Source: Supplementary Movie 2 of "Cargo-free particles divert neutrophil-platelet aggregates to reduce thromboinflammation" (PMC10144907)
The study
The authors use a mouse model of acute systemic inflammation, made by injecting bacterial lipopolysaccharide (LPS) into the peritoneum, and film blood vessels of the exposed mesentery in anaesthetised mice. They test whether injected polymer particles carrying no drug change how neutrophils and platelets interact with the vessel wall.

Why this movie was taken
It is the non-LPS control, to be compared with mice given LPS. No particles are listed for this movie. The mice are 3-4 week old female C57BL/6. Neutrophils are labelled with anti-Ly6G Brilliant Violet 421 (blue) and platelets with anti-GP1b DyLight 649 (red), both injected into the blood; the fluorescence is merged with brightfield. Single panel, 25x oil objective; vessels chosen were about 150 µm wide. 60 frames; the printed clock runs from 0 to 42.7 s, about 0.7 s per frame (the methods state 100 ms intervals, which does not match). Scale bar 10 µm. In the analysis, cells counted as firmly adherent were those that did not move during the whole video.

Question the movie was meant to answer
How do labelled neutrophils and platelets behave in a mesenteric vessel without LPS, and do any stay attached to the wall?

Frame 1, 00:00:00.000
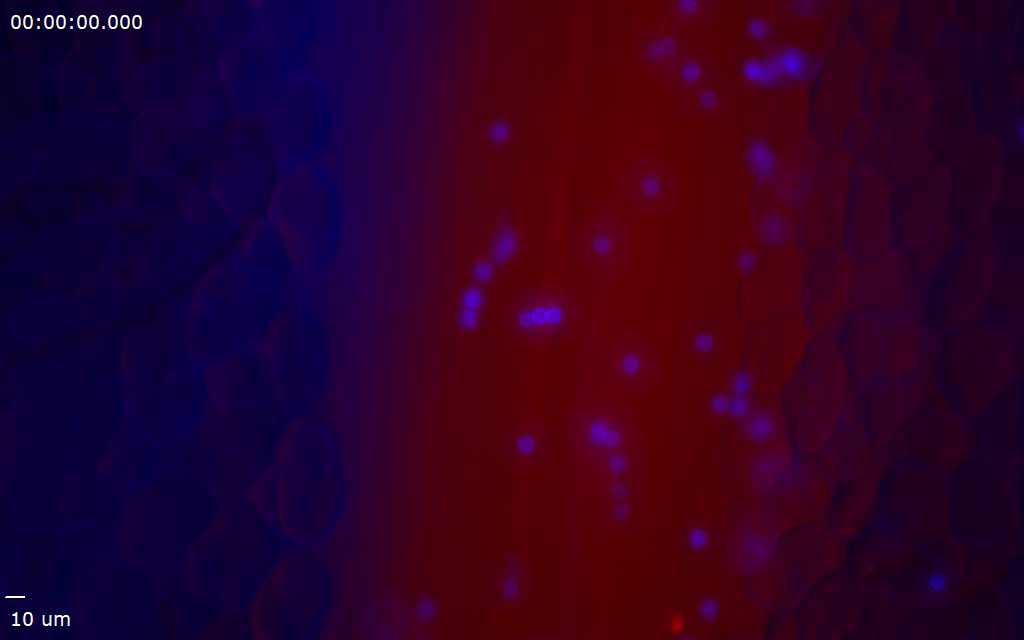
The system is a mesenteric vessel, probably a venule, running between fat cells, the large rounded outlines on both flanks. Blood carries neutrophils (Ly6G) and platelets (GP1b) past the endothelium. In venules generally, endothelial P-selectin catches neutrophils on PSGL-1 so that they roll. Chemokines can then activate β2 integrins, which bind ICAM-1 and stop them. LPS strengthens these steps, so this mouse without LPS supplies the baseline: how much capture occurs, and does any become firm arrest?

The vessel already holds dozens of neutrophils, singly and in short strings or clusters. Most are round and sharply outlined, which suggests they are moving slowly at or near the wall, since cells carried in the fast stream should smear during exposure. Their spread across the vessel's width fits cells on the curved wall facing the objective, and the hazier ones near one edge probably lie at another depth. Platelet label fills the lumen with faint lengthwise streaks, consistent with platelets flowing freely; only one compact bright spot could be a small aggregate or a slowed platelet. One neutrophil lies outside the main lumen, in tissue or perhaps a capillary.

Surgical exposure alone can mobilise P-selectin, so rolling without LPS would not be surprising. A single frame cannot separate rolling from arrest.

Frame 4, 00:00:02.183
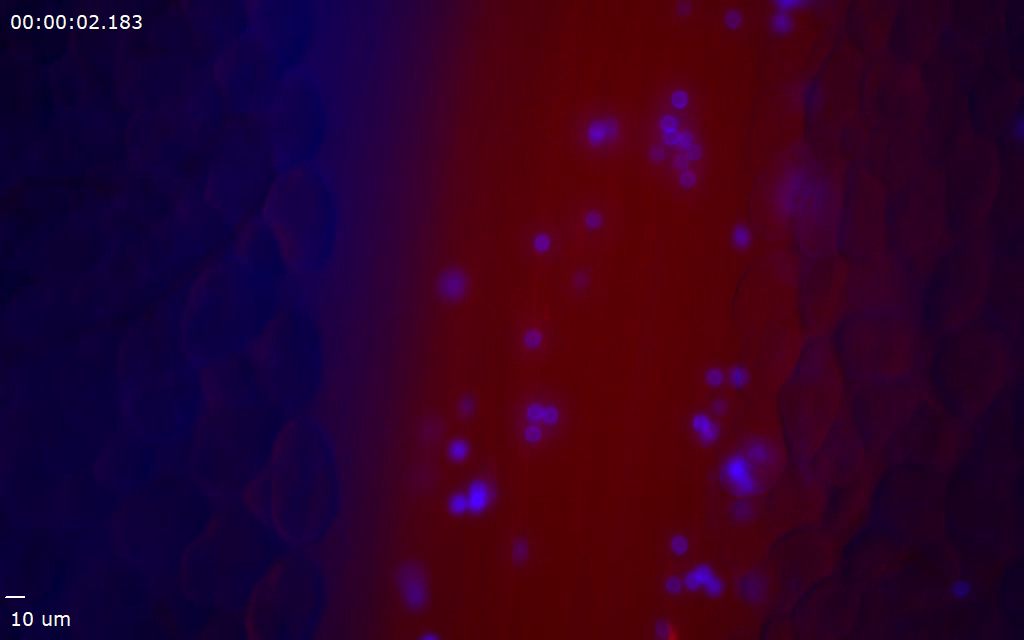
The neutrophils are rolling: they travel along the endothelium together but do not stop. One cell near the vessel's middle can be followed throughout, advancing steadily about 100 µm in 2.2 s, or roughly 45–50 µm/s by the scale bar. Venular blood usually flows much faster, so the endothelium is probably braking these cells through short-lived selectin–PSGL-1 bonds. Small groups, including a bright cluster near one margin, move at similar speeds. They could be cells rolling close together or tethering to one another. I find no luminal neutrophil that held its place, so nothing yet suggests integrin-mediated arrest.

The compact GP1b spot, in contrast, shifts only slightly, much like the surrounding tissue, while neutrophils pass beside it. It is therefore probably an attached platelet or small aggregate, whereas the other platelets still look free-flowing.

The neutrophil outside the main vessel moves at about 5 µm/s, too fast for crawling, which favours the capillary reading over tissue.

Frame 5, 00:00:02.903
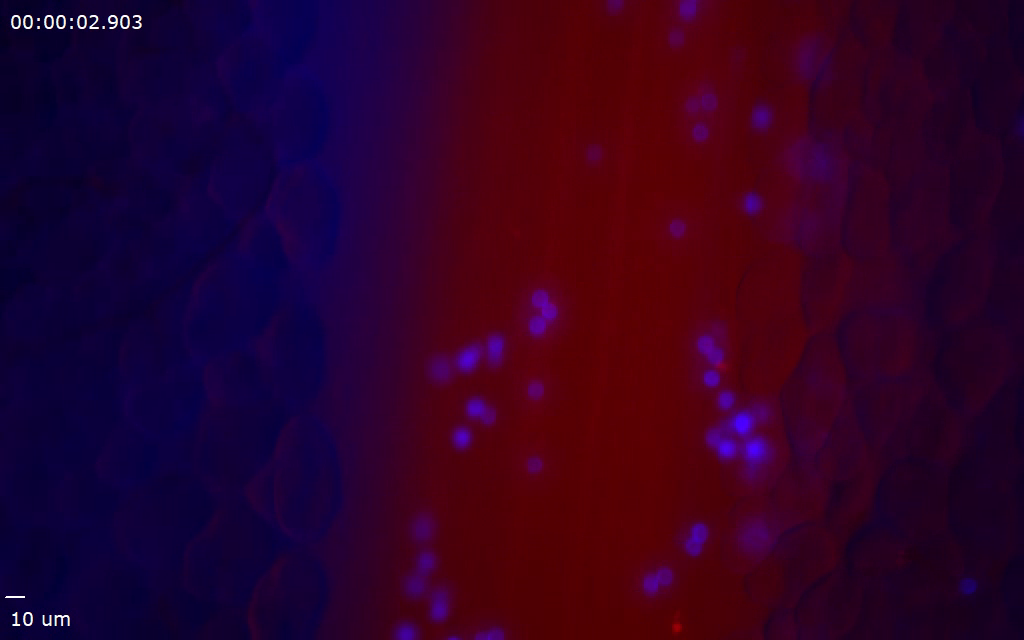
The neutrophils are still rolling without settling. A pair near one wall, trailed by a dimmer cell, keeps its arrangement while advancing about 40 µm in 0.72 s (roughly 55 µm/s), and a trio nearer the middle probably covers about 50 µm. Such a spread is expected if selectin bonds form and break at different rates on each cell, though cells in faster flow could contribute. Other matches are ambiguous because the cells travel about as far between frames as their spacing. I find no neutrophil convincingly held in place.

The GP1b spot again moves only with the tissue, supporting wall attachment. A small GP1b signal now lies beside the rolling pair; it could be a platelet bound to a neutrophil or one merely passing by.

The neutrophil outside the vessel keeps moving away from it. In this last step the tissue shifted the same way, but the fat cells are now almost back where they began, while this neutrophil has travelled about 18 µm in 2.9 s (6 µm/s). Tissue motion therefore cannot explain its progress, and transit through a capillary stays likelier than crawling.

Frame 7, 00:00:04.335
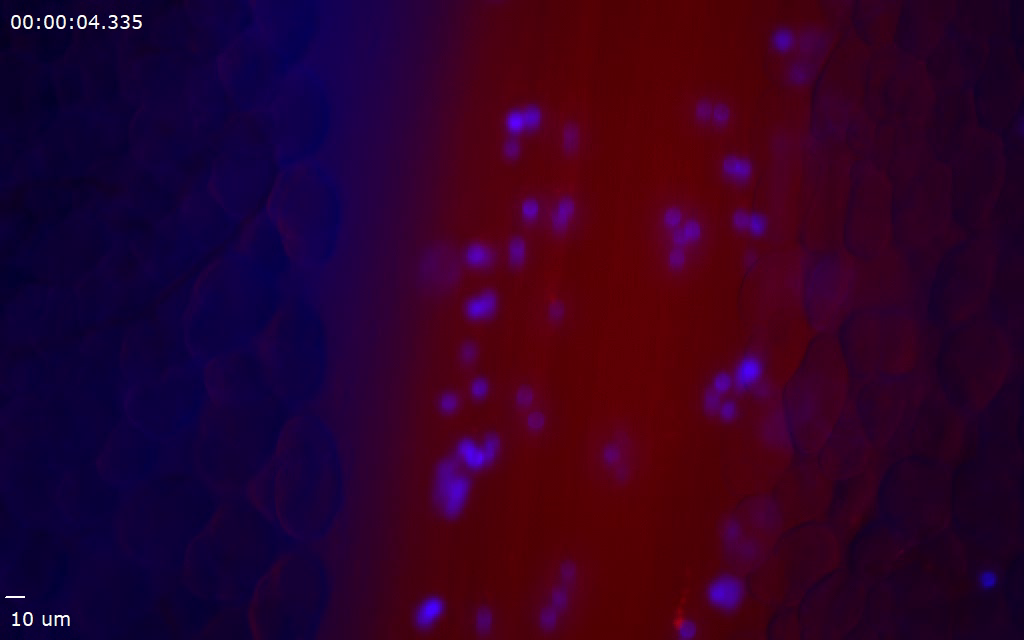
Neutrophils keep rolling in loose groups, and the population along the vessel is replenished: new singles and clusters now occupy the margin opposite the brightest group. That group advances by roughly 30 µm in 1.4 s and its arrangement changes. It is probably rolling slowly (about 20 µm/s), or other cells may have replaced some of it. No luminal neutrophil clearly holds its position, so firm arrest remains unsupported.

The GP1b signal beside the rolling cells moved roughly 20 µm with several of them before I lost it. This modestly favours a platelet carried on a neutrophil, possibly through platelet P-selectin and PSGL-1, over one passing by. The attached GP1b spot stays put; it first gains a second small dot and then a beaded string reaching about 15 µm downstream, so a few more platelets may have caught on it, at least briefly.

The neutrophil outside the main vessel moved another 8–10 µm while neighbouring fat cells barely shifted. That is too fast for crawling, which keeps capillary transit the likeliest reading.

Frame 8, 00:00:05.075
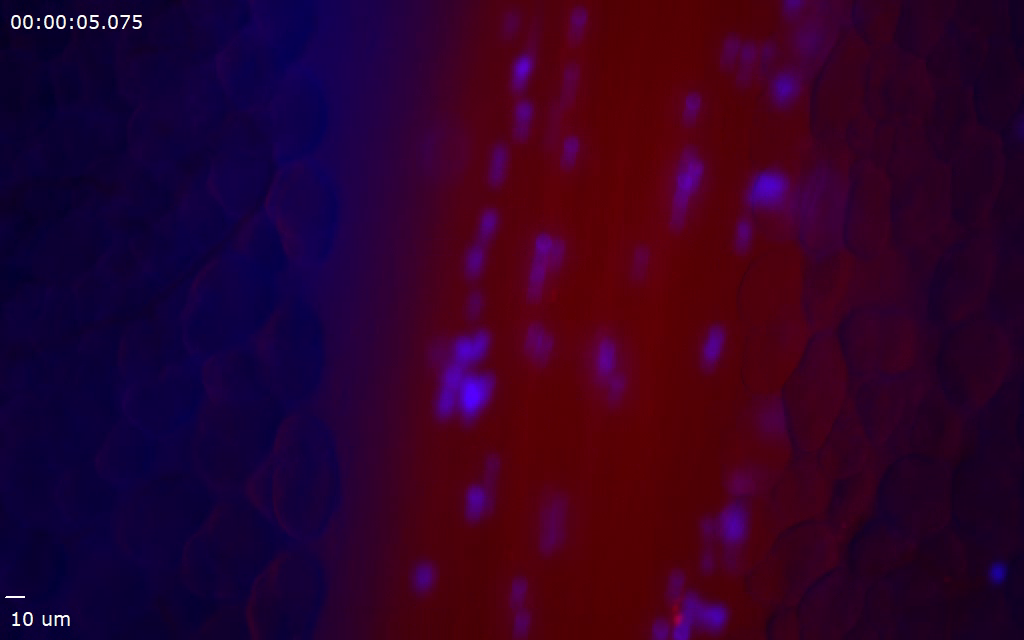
The neutrophils are now travelling faster along the wall. Nearly all are stretched along the flow while the fat cells stay sharp, so the cells themselves moved appreciably during the exposure. A dim group near mid-vessel keeps its arrangement while advancing about 50 µm in 0.74 s (roughly 70 µm/s), faster than the earlier 45–55 µm/s. A shared speed-up suggests a brief rise in blood flow, probably pulsation or breathing, rather than selectin bonds weakening independently on each cell. The large marginal group seems to have advanced by a similar distance, though other cells may have joined or replaced it, which argues against sustained slow rolling there.

The attached GP1b spot holds its place as several neutrophils crowd around it. Platelet P-selectin could slow them, but they may only be passing. No luminal neutrophil is convincingly arrested.

The neutrophil outside the vessel moved another 6–7 µm in the same direction against nearly still tissue, further supporting the capillary reading.

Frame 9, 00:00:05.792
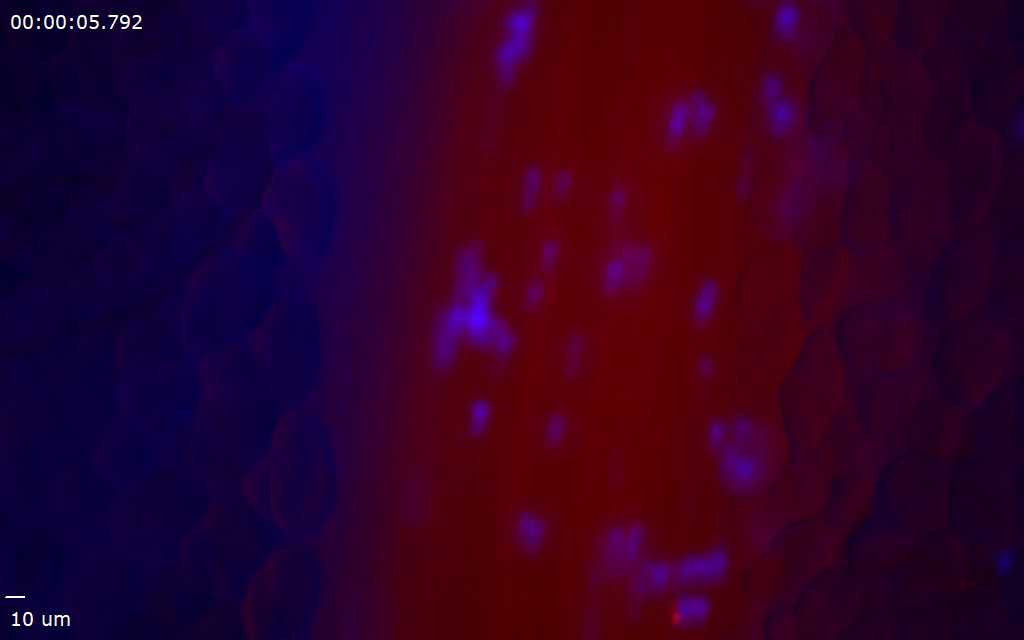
The neutrophils keep rolling at the faster pace, but not uniformly, so flow alone does not set their speed. The large marginal group travels about 40 µm in 0.72 s (roughly 55 µm/s) and spreads along the flow as its members change places. A dim mid-vessel cell covers about 50 µm (70 µm/s). Near the opposite wall, one neutrophil probably advances only 20–25 µm, if it is the same cell. Differing numbers of selectin bonds, or differing distance from the wall, could explain this spread. That the group loosens suggests neighbours rolling close together more than a firmly bound aggregate.

The attached GP1b spot holds its place. Most neutrophils that crowded it have moved on, while one or two now lie alongside, so contact has not produced lasting capture of the crowd. A second, very faint GP1b signal mid-vessel may also be stationary. No neutrophil is convincingly arrested.

The neutrophil outside the vessel advances another 7–8 µm, still consistent with capillary transit.

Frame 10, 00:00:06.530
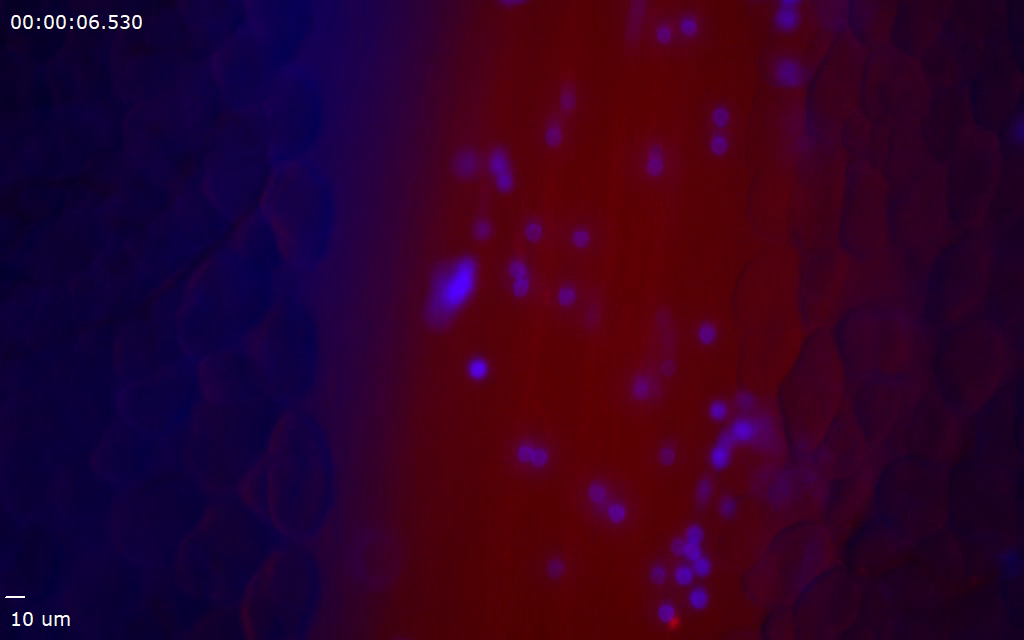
The neutrophils have slowed but are still rolling, which fits the earlier speed-up being a brief pulse of flow. Most are round and sharply outlined again, so they moved little during this exposure. A bright neutrophil near one wall and the large marginal group just ahead of it probably advanced together by about 22–25 µm in 0.74 s (30–35 µm/s), below their earlier pace. A mid-vessel pair probably covered about 40 µm (53 µm/s), so slowing was uneven. Slower flow puts less drag on each cell, which should let selectin bonds hold longer, although the group now looks more compact partly because smearing is gone.

Near the attached GP1b spot, eight or so neutrophils lie beside it or just downstream. The spot itself holds its place; one neutrophil touches it, but its position differs from the earlier neighbours', so capture is not shown. No luminal neutrophil is convincingly arrested.

The neutrophil outside the vessel dims and shifts only about 4 µm, perhaps leaving focus; this adds little to the capillary reading.

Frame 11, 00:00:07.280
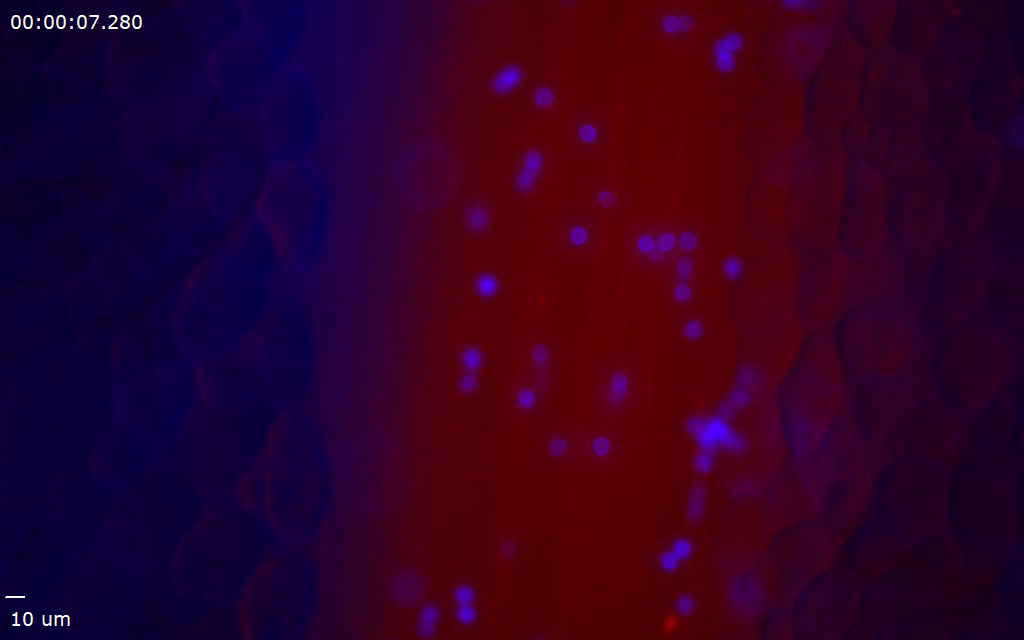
The neutrophils have sped up again while still rolling. The isolated bright cell near one wall advances about 45 µm in 0.75 s (60 µm/s), and a mid-vessel pair probably covers about 57 µm (75 µm/s). Yet most cells look round and sharp, so they were moving slowly during the exposure itself. Speed therefore probably rises and falls within each interval, as expected if pulsatile flow sets the drag on selectin bonds; the "slowing" I described earlier may be one phase of this cycle.

The large marginal group is no longer recognisable where rolling at these speeds would have taken it. Its members may have separated, left focus or been released into the stream; in any case they were not firmly adherent. Near the opposite wall, a branched cluster now overlaps part of an earlier group's position, but its altered arrangement suggests new arrivals, perhaps from the crowd near the attached GP1b spot.

That spot holds still while the crowd has largely dispersed, leaving one neutrophil close by. Platelet contact has thus not held the crowd, and I find no convincing neutrophil arrest.

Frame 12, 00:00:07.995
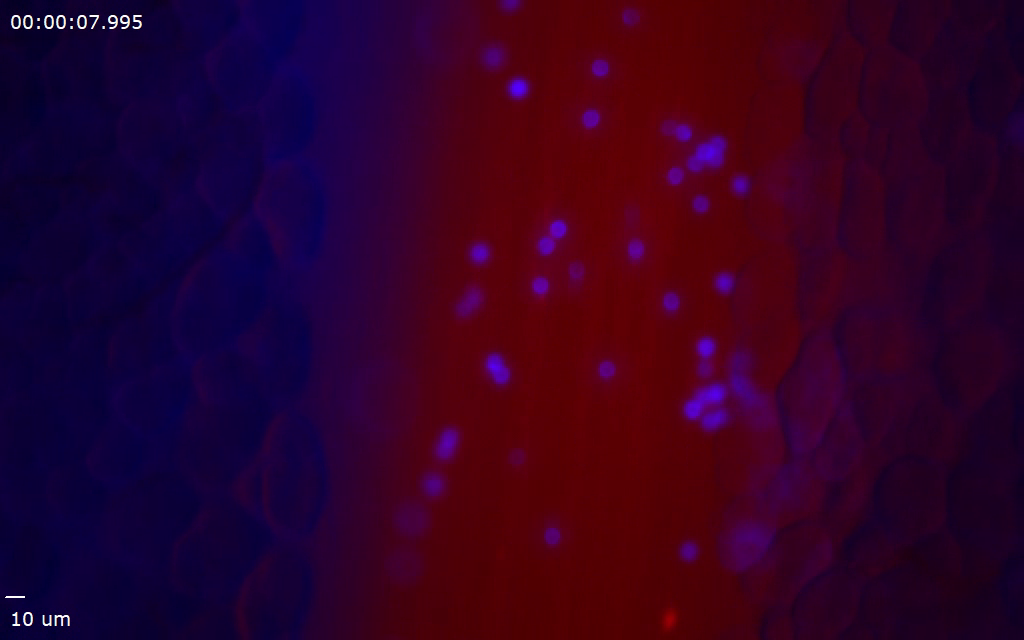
The neutrophils keep rolling through, and the one site of platelet contact has now emptied. The attached GP1b spot moves only a micrometre or two, within tissue drift, yet no neutrophil touches it any more. The nearest lies about 35 µm downstream and may be its last neighbour, rolling at roughly 40 µm/s. Whatever bonds form there, perhaps platelet P-selectin to PSGL-1, have not held neutrophils.

Along the same wall, the branched cluster has given way to about five separately visible cells slightly downstream. Either its members rolled slowly and loosened, or faster arrivals replaced them; neither is firm arrest. A second compact group further along could even be the original cluster.

Speeds are uncertain. Close matches give about 60–80 µm/s, but the isolated bright neutrophil's only good candidate implies about 145 µm/s, too fast for typical rolling and perhaps brief detachment into flow, or a different cell. Correction: my earlier paired-frame speeds may be underestimates, since they favoured short matches, so the pulsatile-flow cycle remains tentative.

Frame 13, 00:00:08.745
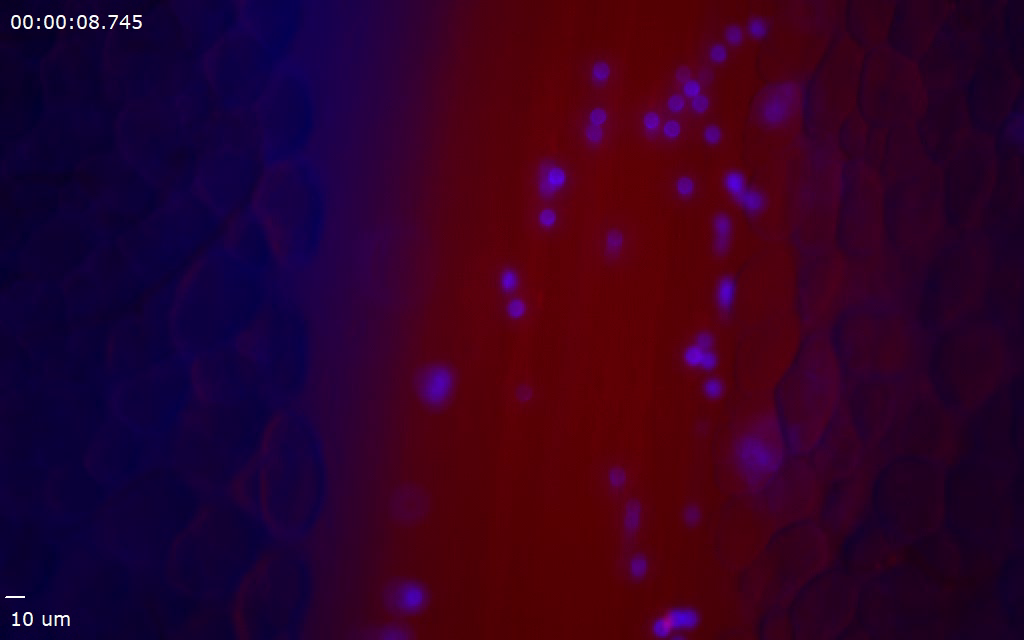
The neutrophils keep rolling, and new arrivals have refilled the site of platelet contact. The attached GP1b spot stays within about 2 µm of its place, but two or three neutrophils now touch it. The site was empty 0.75 s ago, so these are fresh contacts. They could be platelet P-selectin engaging PSGL-1 or chance passage, and earlier neighbours there did not stay.

Mid-vessel neutrophils travel at clearly different speeds. A triplet that roughly keeps its arrangement probably advanced about 35 µm (46 µm/s), while two single cells nearby probably covered about 65 µm (near 90 µm/s). A hazier cell near one wall covered about 45 µm (60 µm/s), so neutrophils at another depth also travel with the flow. Some cells near that wall are stretched along the flow while most mid-vessel cells stay round. Unless these are overlapping pairs, speeds differ within a single exposure, so pulsatile flow cannot be the whole explanation; differing bonds or distance from the wall must contribute.

One mid-vessel neutrophil lies within 2–3 µm of an earlier cell's position. Replacement seems likelier than arrest, because cells around it moved on, but two frames cannot settle it.

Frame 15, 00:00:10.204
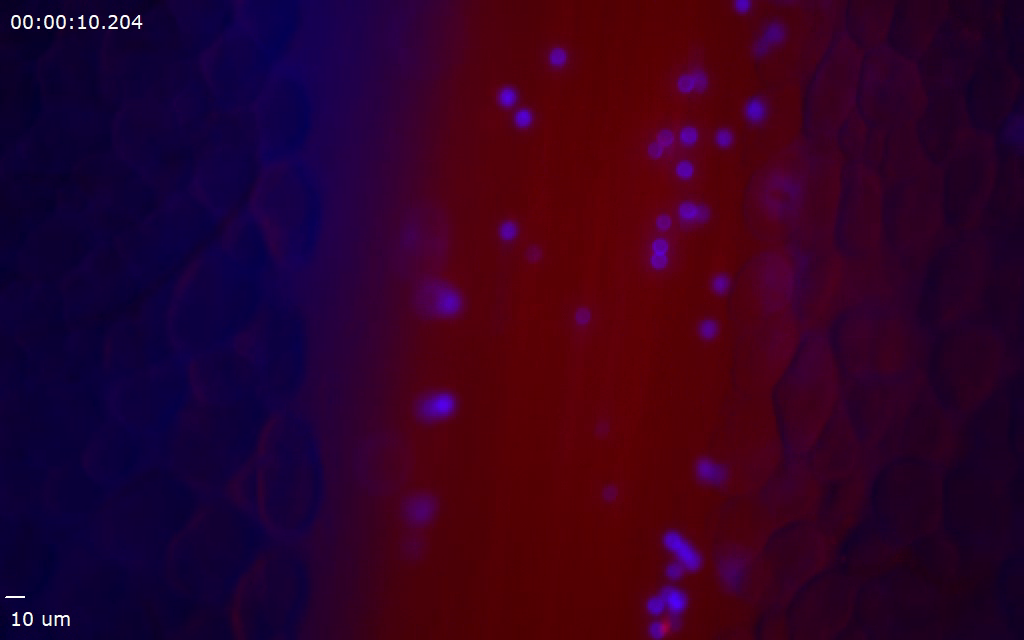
The neutrophils keep rolling, and those at the platelet site show passing contact more clearly than before. The cells that touched the attached GP1b spot have probably left as a diagonal chain, now about 40 µm downstream. It advanced at roughly 30–35 µm/s over the latter half of the interval with its arrangement kept. New neutrophils have taken their place, while the spot stays within about 4 µm. One neighbour may have kept its offset from the spot for 0.7 s, so a brief P-selectin–PSGL-1 tether is possible, but replacement is equally plausible.

A dim mid-vessel neutrophil gives the steadiest track, about 75 µm in 1.46 s (52 µm/s), with no pause. A nearby pair first matched this pace in step, then probably sped up. The slower chain beside these cells again suggests that local bonding or distance from the wall sets speed, rather than flow pulses alone.

The mid-vessel neutrophil I flagged as possibly stationary did not persist, which favours replacement. I find no convincing firm arrest.

